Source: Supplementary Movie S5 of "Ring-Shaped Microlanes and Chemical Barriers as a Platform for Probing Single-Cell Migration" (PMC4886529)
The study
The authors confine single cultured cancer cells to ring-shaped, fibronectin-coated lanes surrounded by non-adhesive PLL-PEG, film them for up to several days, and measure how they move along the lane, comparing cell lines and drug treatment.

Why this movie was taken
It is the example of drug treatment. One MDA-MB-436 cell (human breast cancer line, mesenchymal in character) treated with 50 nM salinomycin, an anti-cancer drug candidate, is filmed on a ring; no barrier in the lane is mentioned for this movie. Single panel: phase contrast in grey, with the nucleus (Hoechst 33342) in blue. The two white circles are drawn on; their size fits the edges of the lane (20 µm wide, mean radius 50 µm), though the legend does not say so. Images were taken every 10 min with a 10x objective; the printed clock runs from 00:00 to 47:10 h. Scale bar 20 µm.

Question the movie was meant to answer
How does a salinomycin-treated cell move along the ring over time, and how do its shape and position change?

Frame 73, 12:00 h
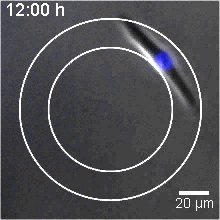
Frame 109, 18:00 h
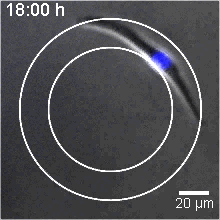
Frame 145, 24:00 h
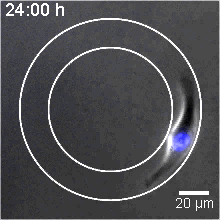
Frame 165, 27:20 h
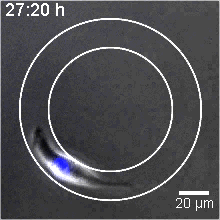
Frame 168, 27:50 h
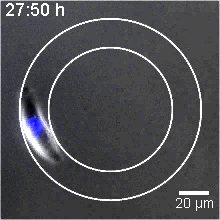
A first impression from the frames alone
The nucleus moves radially inward when the cell is stretched, so its radial position may report cell tension. Seen (my rough estimates, distance of nucleus from the drawn centre): in the upper-right sector it is about 54 µm at 08:00 when the cell is shortest, about 48-49 µm at 12:00-21:30 when stretched, and about 56 µm at 41:40 when compact and running. It also drops from about 48 µm at 45:00 to about 35 µm at 47:10 as both ends hold. Comparing within one sector reduces the effect of misplaced drawn circles. Known: a tensed strand between two anchors on a curve tends toward the chord. Inference: on curved lanes the nuclear radius could give a label-free readout of tension against lateral adhesion, something straight lanes cannot show.

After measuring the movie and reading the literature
Stretched cells sit closer to ring's inner edge
In two of five filmed cells on ring-shaped tracks, one drug-treated and one not, the nucleus lay a few micrometres nearer the inner edge when the cell was long, but the link was loose and nothing here shows that it measures tension.

The test that would settle this, a labelled lane with myosin inhibited in many cells, cannot be run on these films. What follows shows an association in 2 of 5 cells; its cause is inferred.

A cell that grips a curved track at both ends should be pulled toward the straight line between its grips. The first reader saw this salinomycin-treated cell's nucleus move inward as the cell lengthened, and proposed nuclear radius as a gauge of tension.

I tracked nucleus and cell ends through all 284 frames. The drawn circles are misplaced: the late runs put the true lane about 5 µm higher and 2 µm to the right, and a background dot drifts about 2 µm. After correction the nucleus lies at 48.8 µm in the first 10 h, when the cell spans 59° of the ring, and at 43-44 µm from 12 to 22.5 h, when it spans 92-145°. Within each of four sectors long cells lie further in than short ones, though two sectors have few short-cell frames. In the last hour the body moves over the passivated centre, a single event.

The untreated cell of Movie S1 shows a similar slope, about half a micrometre per 10°, in five partly overlapping sectors. Late in S1 the cell is long yet moving, and its nucleus is still inward, so rest alone is not the reason there. The two barrier films are near null and the HuH7 cell is mixed, with cell ends hard to find.

The gauge fails. From 12 to 22.5 h the span grows by half and the chord recedes from 4 to 22 µm inside the nucleus, but the nucleus moves about 1 µm: it has met the inferred inner edge. In a second rest, equally long, it sits at 49 µm; one running frame spans 160° at 52.9 µm. Short cells in one sector lie at 45.9 µm early and 50.6 late. Short-term coupling is weak in all five cells, and over the whole S5 film the block correlation is only -0.40 (p=0.06). Slow history and motility state remain live rivals. I put path-shortening against the inner edge at about 50%.

The source paper's Fig. 2a,c already plots an inward rest for the S1 cell, uninterpreted in the passages I read. Its authors chose a large ring to stop cells spanning the centre. The chord model for cells on concave surfaces is the nearest known result. What is left as new is a loose length-radius relation in two cells: tidy, modest, and expected.

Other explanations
1. Misplaced drawn circles. The offset is real (about 5 µm) and inflates the apparent radius at 30-36 h (54.6 drawn, 49.0 corrected). It cannot make same-sector shifts; in S1 the fitted offset terms are under 1 µm. As sole cause: about 5%.

2. Drift of the field. The dot moves about 2 µm; correcting it leaves the shift (48.8 to 43.2). If the dot sits on the optics, substrate drift is not excluded. About 10% for a substantial part.

3. Motility state rather than length (runners outward, resters inward). In S5 after frame 140 span and speed correlate at -0.85 and cannot be separated; before, r-speed +0.53 v r-span -0.81. For: frame 153, long but running, sits outward. Against: S1's long, moving late epoch. About 20%.

4. Slow history: the cell takes a path and keeps it. For: weak detrended correlation, different r at equal length in two rests, and a baseline of 45.9 v 50.6 for short cells in one sector. About 25% as a major contributor.

5. Detachment at the end. At 46-47 h the body straightens over the passivated centre with arms spanning about 150°. One event, cut off by the end of the film; it could be lost side adhesion or a locally faulty lane.

6. Salinomycin: not needed, since untreated S1 does it (n=1 cell each).

These shares overlap; several may act together.

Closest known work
Nearest opened: PMC3350529 (passages), the 'chord model': cells anchored at distant points of a concave surface contract into straight tensile chords. Same: tension between anchors on a curve pulls toward the chord. Differs: tissue in pores; no single-cell nuclear radius on a flat ring lane. Left as new: only the measured length-radius relation, in 2 of 5 cells.

PMC6162274 (opened in passages): curvotaxis; nucleus and actomyosin position cells in concave valleys, blebbistatin gives a homogeneous distribution. Differs: 3D sinusoidal surfaces.

PMC11062138 (opened in passages): review of 1D lanes; nucleus, front and back tracked along the lane; radial axis not treated in what I read.

PMC10942803 (opened in passages): C2C12 on wide rings; nucleus-centrosome axis points to the outer border; chirality question.

PMC10482382, PMC12527913, PMC4309897 (abstracts only): actin cables or contractility at concave edges and gaps.

PMC4886529 (source, opened): Fig. 2a plots r for one cell without interpreting it.

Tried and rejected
Background cross-correlation for drift: dominated by compression blocks and fixed pattern (cc 0.4-0.7), so a dot was tracked instead. Whole-film median background: contaminated because the cell sits in one sector for 23 h; replaced by a median over mobile epochs. Circle fit to frames 1-140: meaningless (R 21 µm, one sector). Span per frame jumps when dim tips drop out, so medians are used; the same noise would weaken the detrended correlations. S2 spans above 300° are segmentation errors, excluded from its regression. S2 and S3 nulls are weak evidence, as broad faint lamellipodia make the ends uncertain. Circle offsets of 4-5 µm are suggested for S3 and S4 too. Chord distance predicts r no better than span in 12-22.5 h (-0.26 v -0.29). I first called the 30-36 h rest a plain counterexample; within its own sector it is 3-4 µm inward of the few short-cell frames, so it counts against a fixed calibration, not against the direction of the shift. No calls remained for further tests.

